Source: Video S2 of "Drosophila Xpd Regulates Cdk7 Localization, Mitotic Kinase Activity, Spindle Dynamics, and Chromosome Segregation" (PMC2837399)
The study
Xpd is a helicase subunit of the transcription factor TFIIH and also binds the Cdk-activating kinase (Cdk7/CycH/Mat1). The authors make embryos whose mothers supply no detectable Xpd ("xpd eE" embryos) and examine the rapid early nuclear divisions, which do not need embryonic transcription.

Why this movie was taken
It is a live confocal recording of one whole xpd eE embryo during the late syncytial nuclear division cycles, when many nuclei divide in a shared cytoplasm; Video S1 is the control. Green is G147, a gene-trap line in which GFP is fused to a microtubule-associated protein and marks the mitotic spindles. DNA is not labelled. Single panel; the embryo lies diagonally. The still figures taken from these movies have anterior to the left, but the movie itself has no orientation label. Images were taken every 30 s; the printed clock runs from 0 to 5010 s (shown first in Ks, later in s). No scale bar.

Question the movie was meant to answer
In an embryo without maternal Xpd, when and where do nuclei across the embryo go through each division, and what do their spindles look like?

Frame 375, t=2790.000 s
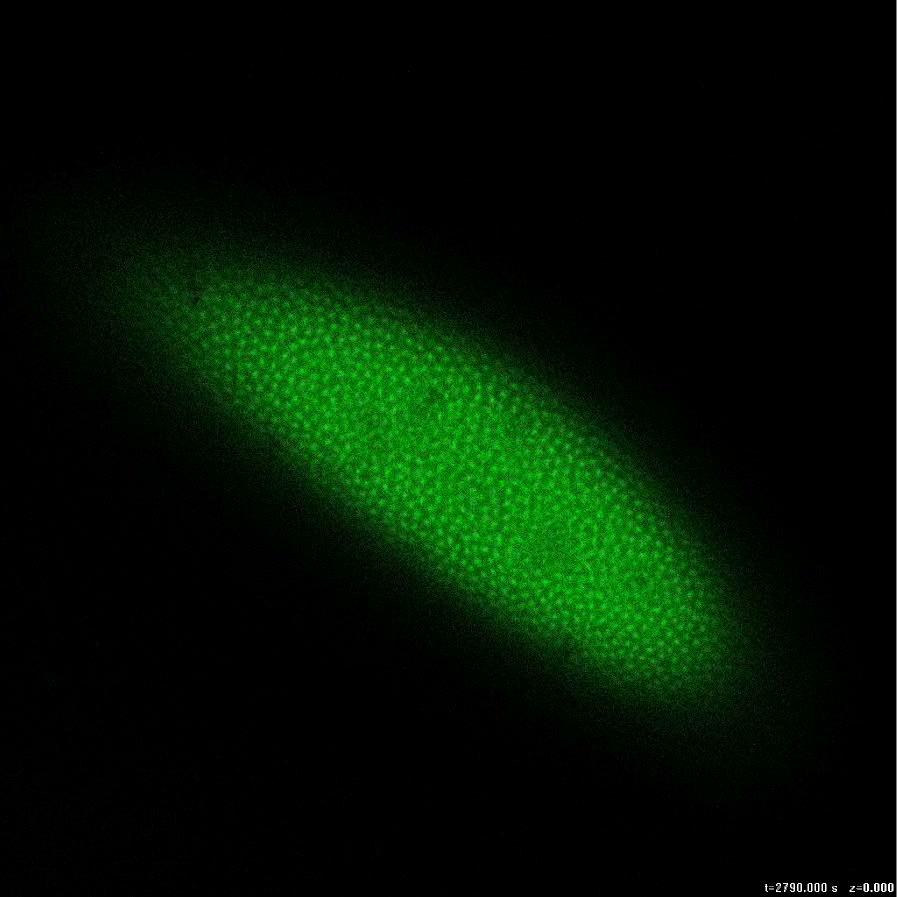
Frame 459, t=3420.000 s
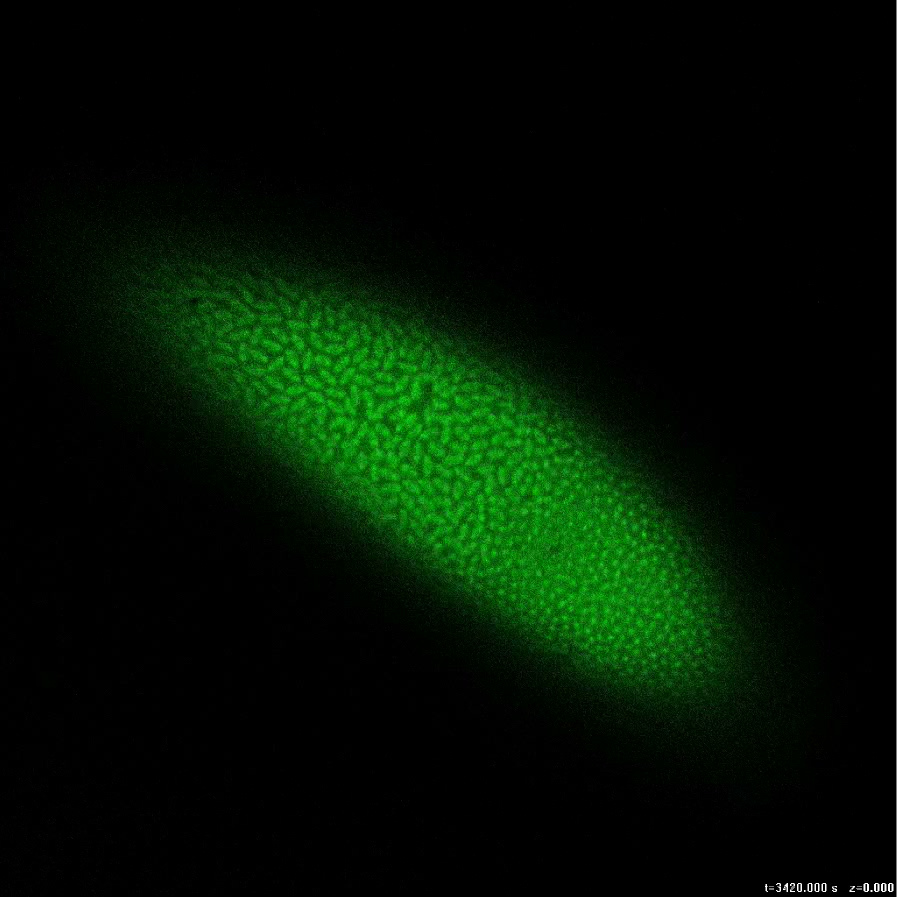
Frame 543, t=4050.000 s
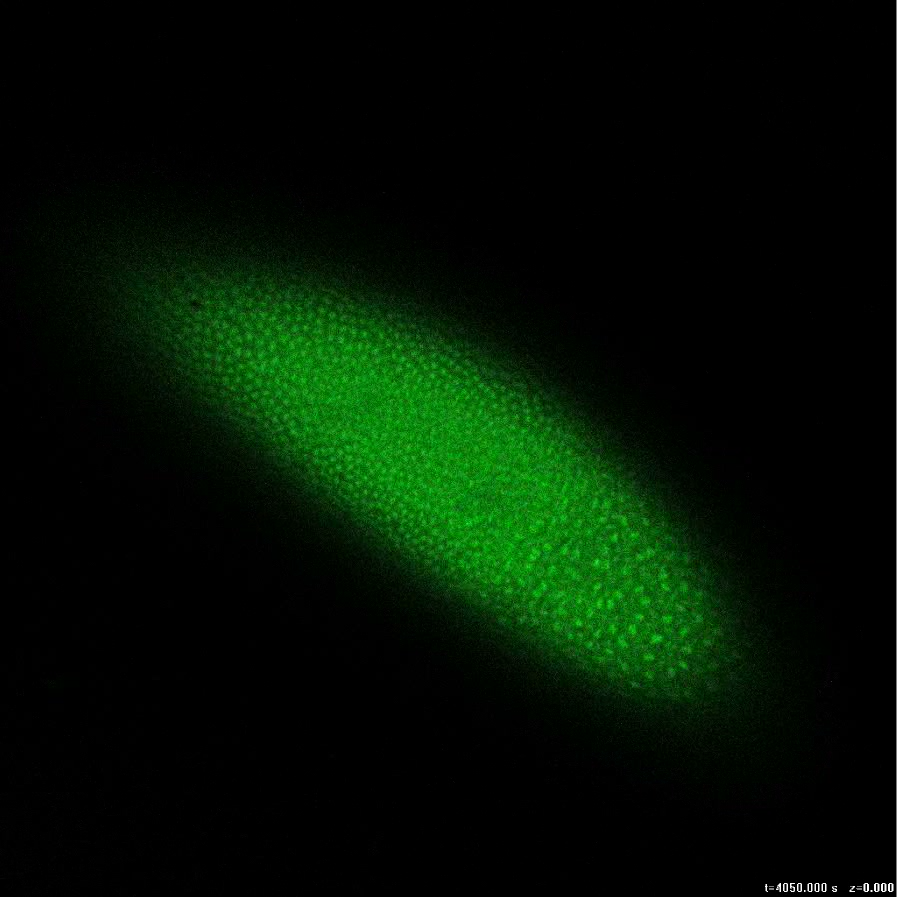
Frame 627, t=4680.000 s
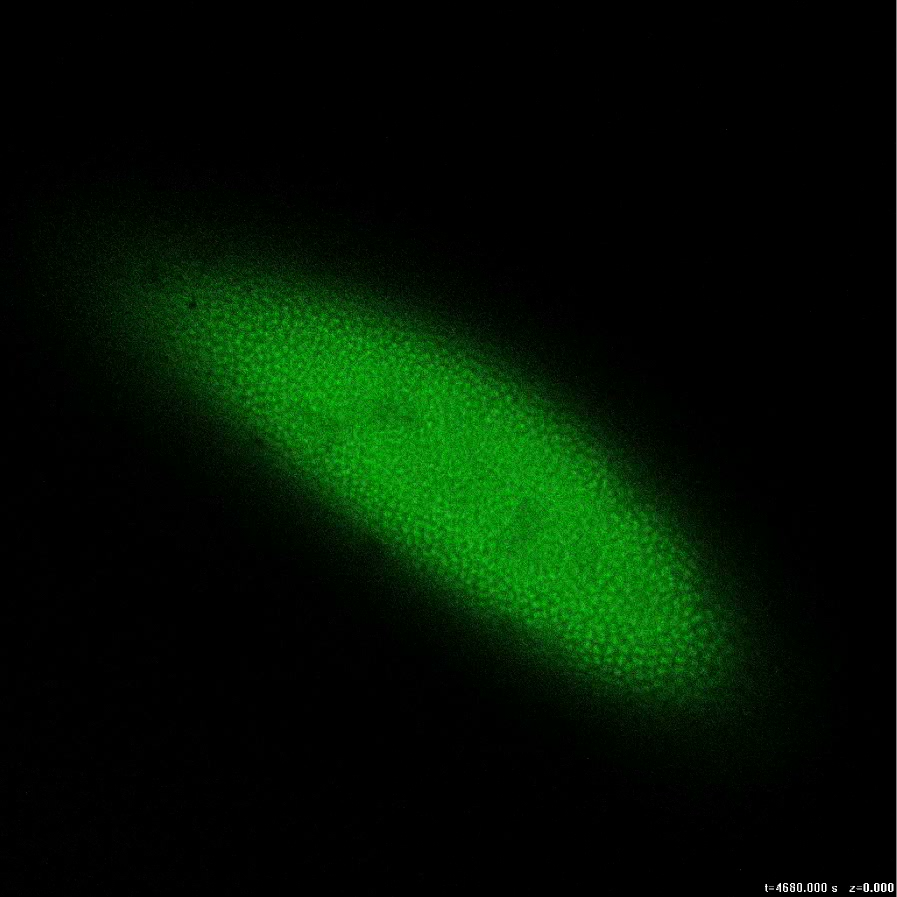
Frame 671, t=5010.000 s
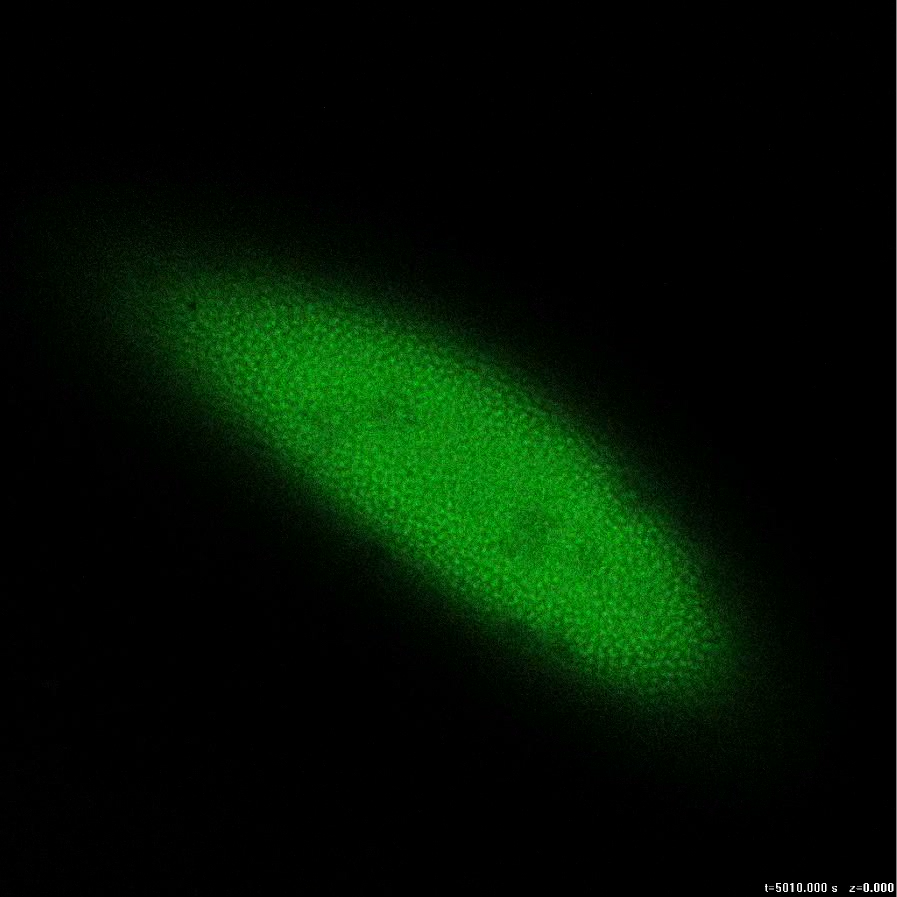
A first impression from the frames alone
The third mitosis crosses as a single slow one-ended wave, so interphase, telophase and metaphase-like nuclei coexist in one cytoplasm. Seen: spindles form at the leading end near 3300 s but only at about 3630-3690 s at the lagging end. At 3720-3870 s the leading part holds bars or interphase foci while the lagging end still has plump spindles. Bars reach the lagging end at about 3960-4020 s. The end-to-end lag grows from about 30 s to 1.5-2 min to about 6 min over three mitoses. Established: normal waves usually start near both poles, slow only moderately per cycle, and cross within about a minute in the control; one-ended waves are reported when Xpd is missing. Inference: coordination of Cdk1 activation between regions fails more than the local mitotic machinery does. This is the clearest departure in the movie.

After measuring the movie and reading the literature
Last syncytial division sweeps slowly from one end
In one fly embryo made without the maternal protein Xpd, the last division of the shared-cytoplasm stage took about five minutes to cross from one end to the other, instead of about one minute from both ends as in the control, and this is the defect the source paper already describes.

What cannot be tested comes first: there is one mutant embryo, one imaged face, no Cdk1 readout and no temperature match. Cause and mechanism therefore rest on the paper.

The observation itself holds, in 1 of 1 mutant embryo. Late syncytial divisions of a normal fly embryo run in quickly from both poles. Here the last one began at one end. At five places along the axis spindles formed at about 3270, 3330, 3345, 3450 and 3570 s and gave way to telophase bars at about 3570, 3630, 3660, 3810 and 3915 s. At 3690 s, telophase or interphase nuclei, bars and full spindles share one cytoplasm. An automated texture measure gives an entry range of 5.4 min, and 4.6-4.7 min on each of three parallel tracks. The control's third mitosis gives 0.8-1.1 min with a two-ended dome, and a cropped second control embryo 1.2-1.4 min. Saturation and the early splice do not explain it.

Three findings narrow the claim. Entry is almost simultaneous over the leading half; most of the delay lies in the lagging half. The preceding mitosis is not strictly one-ended: delay peaks near 0.7 of the length and falls toward the far end. The first mitosis could not be timed, so growth of the lag is measured for two mitoses, not three.

The interpretation is partly supported. Local spindle phase was 5.0-6.0 min against about 4.75 min in the control, while entry shifted by about 5 min and the interval before it roughly doubled. So timing of entry is more affected than length of mitosis. But local machinery is not spared: the paper scores spindle contacts in about two thirds of mutant divisions, and stresses failed Cdk1 inactivation at exit, with PH3 normal in most prophases. Failed Cdk1 activation between regions was not shown by anyone here.

One-endedness alone is weak evidence, since a single anterior front is pictured in normal embryos at 25 C. The size of the lag and the paper's 10/14 mutant against 1/11 rescued embryos, with local mRNA rescue, carry the case.

It is not new. The paper uses this movie for this point; Fig 4C-E show this embryo one cycle earlier, and Fig 4F a fixed embryo with interphase 13, mitosis and interphase 14 together. A later paper repeated it with patient-type alleles, with waves from either pole. What remains is a set of cycle 13 numbers from one embryo.

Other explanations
1. Imaging artefact (focus, curvature, saturation, splice): about 2%. Against: spindle shapes change in order; three parallel tracks agree within 0.1 min; almost no saturation. For: ends out of focus, so total lag is uncertain by about a minute.

2. Ordinary cycle 13 metasynchrony: about 3%. For: normal fronts slow about 0.71x per cycle with large embryo variation, and a single anterior front is shown at 25 C in normal embryos. Against: lag about 5x control; 10/14 against 1/11.

3. Cold, hypoxia or light damage in this embryo: about 10% as main cause. For: not testable here; interphase doubled; n = 1. Against: population and rescue counts, mRNA rescue, repeat under low-phototoxicity imaging.

4. Secondary to spindle-free patches: not excluded as contributor. For: delay is concentrated in the lagging half, and there is a patch near 0.65. Against: all three parallel tracks show the same delay, so one patch is not the sole block.

5. Pure exit failure without delayed entry: under 5%. Entry is itself shifted by about 5 min. An added small exit delay is possible (spindle phase up to 6 min).

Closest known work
NEAREST: PMC2837399 (source, opened). Same embryo, phenomenon and conclusion; its stills are cycle 12 and no lag is plotted.

PMC4283652 (opened): patient-type xpd alleles give one-pole waves almost reaching the other pole, with slowed divisions, rescued by wild-type xpd. Differs: wave may start at either pole; D234N, with disrupted CAK binding in one experiment, showed no asynchrony.

PMC3813724 (opened): normal fronts from near the poles, constant speed, slowing each cycle, equal for metaphase and anaphase onset. No xpd.

PMC13197460 (passages opened): single anterior wave at 25 C in normal embryos, two-ended with a lagging centre at 29 C.

PMC5825849 (opened for 'wave', 'asynchron', 'synchron'; no match): Mms19, same pathway.

Deneke et al. 2016: seen only as a reference in search results, not opened, a lead.

LEFT AS NEW: only numbers from one embryo, namely a 4.6-5.4 min cycle 13 entry lag arising mainly in the lagging half, and local spindle phase close to control.

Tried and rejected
FFT nuclear spacing to number the cycles was unstable; cycle identity comes from Fig 4. Half-maximum exit times failed in the mutant's last mitosis because telophase bars make a second texture peak; replaced by eye-scored crops. End bins of the cross-correlation were discarded (r 0.59-0.9). First mitosis not timed: rim focus only. A smooth, constant-speed front along the whole axis was my first description; the entry times do not support it, being almost flat in the leading half. Wave speed in micrometres per second not given: scale not calibrated, and wild-type table values missing from the text. Light, oxygen and temperature cannot be tested here.

